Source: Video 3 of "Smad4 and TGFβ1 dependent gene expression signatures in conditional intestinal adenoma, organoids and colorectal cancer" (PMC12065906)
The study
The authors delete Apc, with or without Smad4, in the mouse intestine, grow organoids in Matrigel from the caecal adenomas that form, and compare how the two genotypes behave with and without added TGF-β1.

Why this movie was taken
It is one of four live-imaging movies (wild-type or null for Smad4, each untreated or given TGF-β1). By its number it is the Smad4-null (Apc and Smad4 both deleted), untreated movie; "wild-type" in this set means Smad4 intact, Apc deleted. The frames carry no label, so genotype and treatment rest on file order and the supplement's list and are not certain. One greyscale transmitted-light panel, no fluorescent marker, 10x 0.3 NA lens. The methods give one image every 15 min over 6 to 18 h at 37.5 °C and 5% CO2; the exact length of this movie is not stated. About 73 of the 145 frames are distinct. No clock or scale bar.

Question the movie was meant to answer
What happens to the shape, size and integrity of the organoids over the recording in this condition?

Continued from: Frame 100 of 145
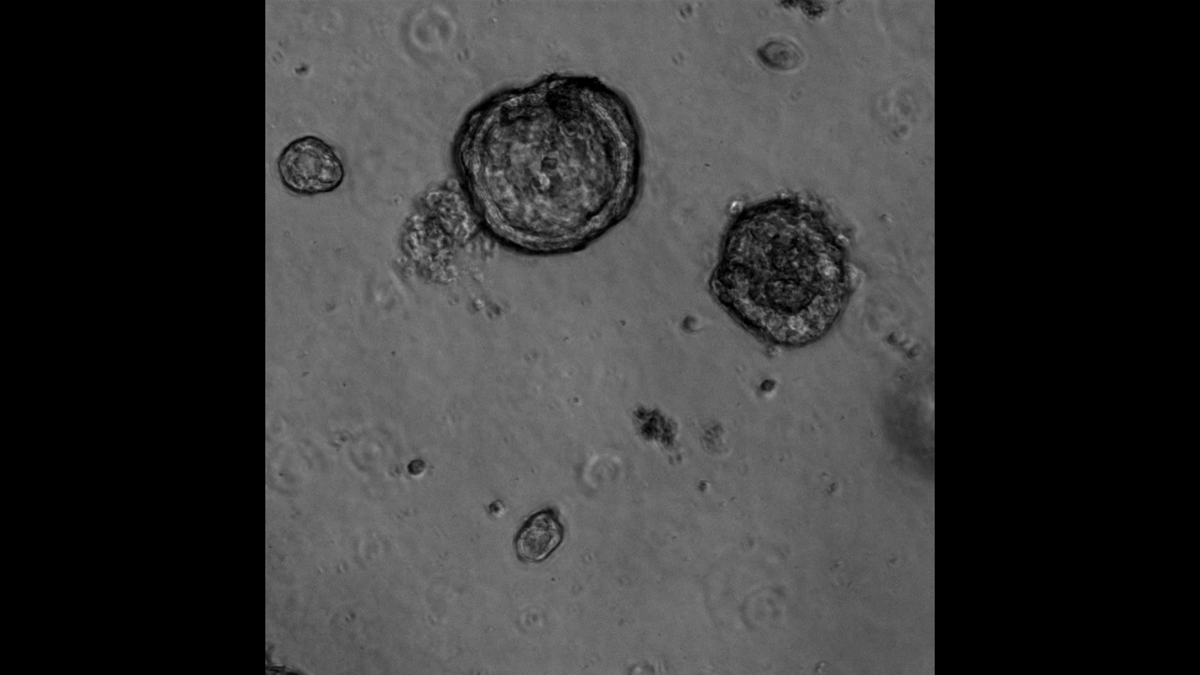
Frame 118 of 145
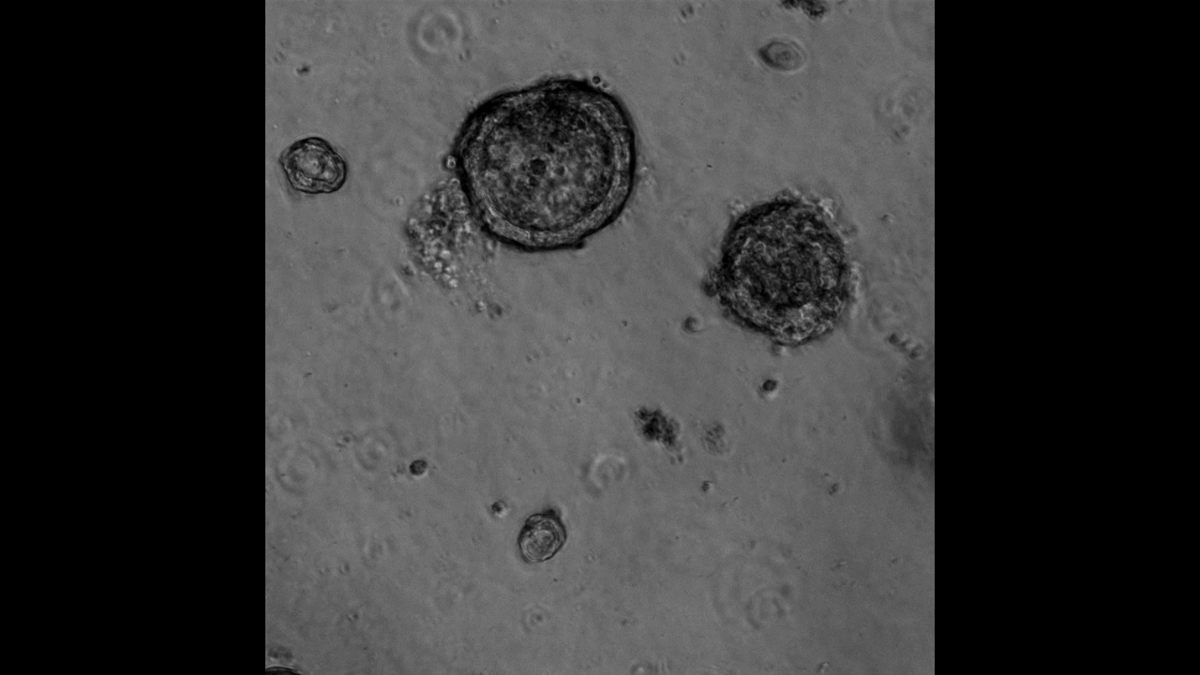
The larger cyst is now starting to deteriorate at its surface, much as its neighbour did after collapsing. About three hours after its own collapse, at the nominal interval, small round bodies appear on its upper margin and on the flank facing the second cyst, then near the granular organoid. They lie on the outer, basal side, whereas normal gut epithelium usually sheds cells into the lumen. They could be basally extruded cells, blebs or debris that leaked through a breach.

Its wall still holds together as an even, thick band. The upper fold smooths out, the interior darkens and the cyst narrows by about 4%. This fits slow contraction around a low-pressure lumen, without reinflation.

The second cyst barely changes size, but bodies crowd its surface and its lower band blurs further, favouring continued cell death or loss of adhesion. The granular organoid breaks into separate round granules. The farther small cyst becomes lumpy and folded again, so its rounding did not last.

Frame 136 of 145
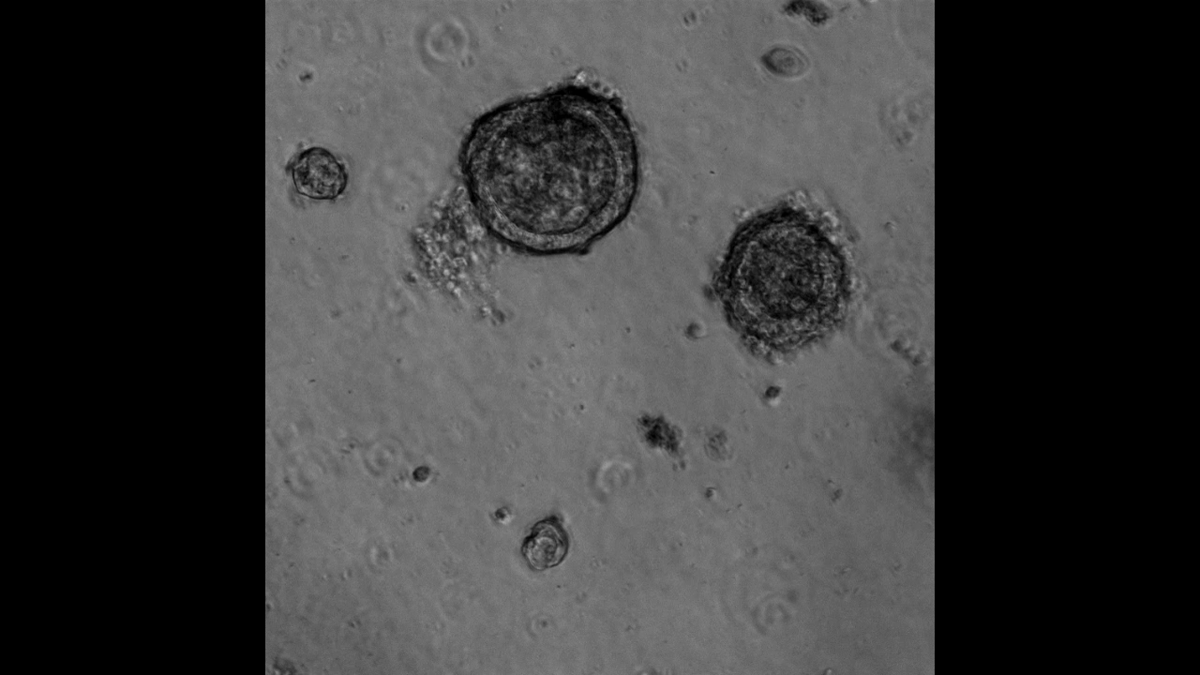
Deterioration has now reached a fourth in-focus organoid, the farther small cyst. Within roughly half an hour, at the nominal interval, it loses its clear lumen and becomes a compact, mottled ball. Its width falls by over a tenth, mostly in one step, and loose material gathers at its edge. The whole field shifts slightly in that step, so focus may blur the lumen, but it would not explain the smaller outline or the lack of recovery. This fits a leak followed by contraction, with some cells blebbing or dying, so the wall I called intact earlier no longer looks sound.

The larger cyst keeps its thick wall and shrinks only about 2 to 3%, so its slow contraction is nearly spent. The bodies on its upper margin grow into a row capped by a larger, pale one, beside a flattened, angular stretch of wall. Cell loss or blebbing is therefore probably concentrated near the former notch. The central clump is indistinct at the end, perhaps broken up or out of focus.

The second cyst stays ragged without shrinking, yet its inner boundary looks clearer again, so the earlier blurring did not mean the wall had dissolved. The lowest small cyst stays closed.

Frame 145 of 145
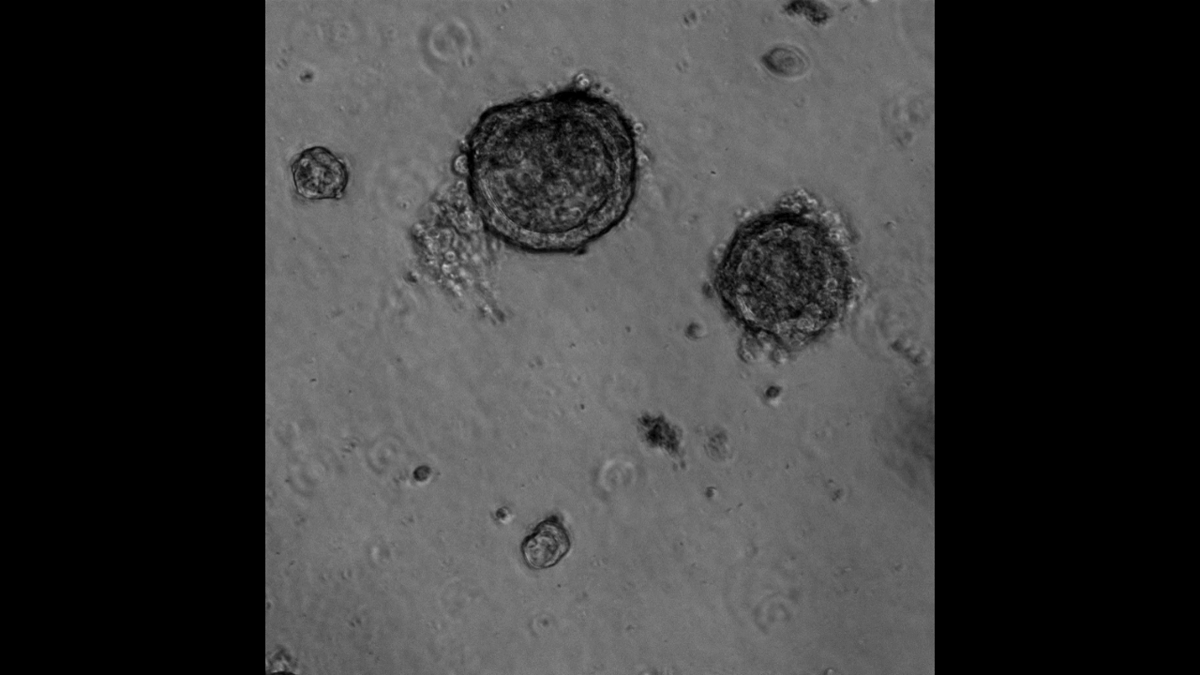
The collapsed epithelia keep shedding or blebbing at their outer surface while the remaining walls stay together. Over about an hour and a half at the nominal interval, round bodies appear on the larger cyst's flank facing the second cyst and beside the granular organoid, so cell loss or blebbing is no longer concentrated near the former notch. That cyst narrows by only about 3% and becomes more angular, probably by residual contraction.

On the second cyst, a cluster bulges from the lower margin and enlarges, and the upper bodies grow. Its darker core keeps a firm outer edge, suggesting dying or poorly attached cells are separating from a surviving shell. Its inner boundary blurs again, so the clearing I noted did not last. The farther small cyst stays compact without reinflating; the lowest stays closed.

Overall, early inflation gave way to abrupt collapse and surface breakdown. If this is the untreated Smad4-null culture, these failures needed neither Smad4 nor added TGF-β; one unlabelled movie cannot identify their cause.

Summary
Adenoma cells form sealed epithelial cysts in Matrigel. Their size depends on fluid secretion and wall growth, set against wall tension and junction strength. Times assume one distinct frame per 15 min, about 18 h in total. For the first 5 h, the two large cysts inflate slowly behind continuous walls. At about 5.3 h (frame 43), the second cyst loses about 14% of its diameter in one step, probably through a breach. At 6 h (frame 49) it drops another 6%, in the same step as an out-of-focus neighbour draws back, then keeps deflating. At about 10 h (frame 82), the larger cyst loses about a quarter of its diameter in one step, then contracts only slowly. Neither reinflates; each ends near 70% of its starting diameter, roughly a third of its volume if near-spherical. As their walls recoil they thicken, and round bodies, probably blebs or shed cells, gather on the outer surfaces from about 11 h (second cyst) and 13 h (larger). Meanwhile, the small organoid beside the larger cyst disintegrates. The farther small cyst balloons briefly near 9 h, recovers, then loses its clear lumen near 16 h, whereas the lowest one stays closed.

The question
In this condition the organoids do not sustain their growth or integrity. The large cysts start round and smooth, enlarge by roughly 6–8% in diameter (frames 1–40), then collapse (frames 43 and 82) into smaller, thick-walled, angular bodies with ragged surfaces (frames 100–145). One small organoid disperses, one compacts late, and one changes shape but persists. The movie answers clearly for shape and size, but only partly for integrity: sudden shrinkage implies leakage, yet no hole, dye loss or death marker is visible. It cannot attribute the failure to Smad4 loss or the absence of TGF-β. By file order, the main cyst also collapses in all three companion movies, including the Smad4-intact, untreated one, so collapse is not specific to this condition; with so few cysts, differences in timing or severity cannot be judged.

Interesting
1. The two large cysts fail at separate times and never reinflate. In pancreatic organoids, cysts inflate, collapse and expand again, which a model explains by wall rupture under osmotic pressure (PMC7903752). The Smad4-intact, untreated cyst also loses about a tenth of its diameter near 3 h and regains much of it by 7.5 h before collapsing for good. Here repair or secretion may fail after the first breach. Confidence: moderate for a breach, low for its cause. Test: put dextran in the lumen, image ZO-1, and change inflation with forskolin or a CFTR inhibitor.

2. Round bodies accumulate on the outer, basal side hours after collapse. This could be basal extrusion, blebbing or leaked debris, perhaps following lost tension or anchorage. Epithelia normally shed damaged cells apically, and some oncogenic mutations switch this to basal (PMC6030118). Confidence: high for their location at the outline, low for identity. Test: membrane and nuclear reporters, cleaved caspase-3, laminin staining, and deliberate puncture of healthy cysts.

3. The small organoid beside the larger cyst contracts and disintegrates without ever inflating widely, so overinflation is unlikely to explain every failure. Shared stress, including imaging, is possible and would fit collapse in every companion movie; local competition with its neighbour is another option. Confidence: moderate for death, low for cause. Test: viability dyes, unimaged controls, and comparison of isolated with touching organoids.

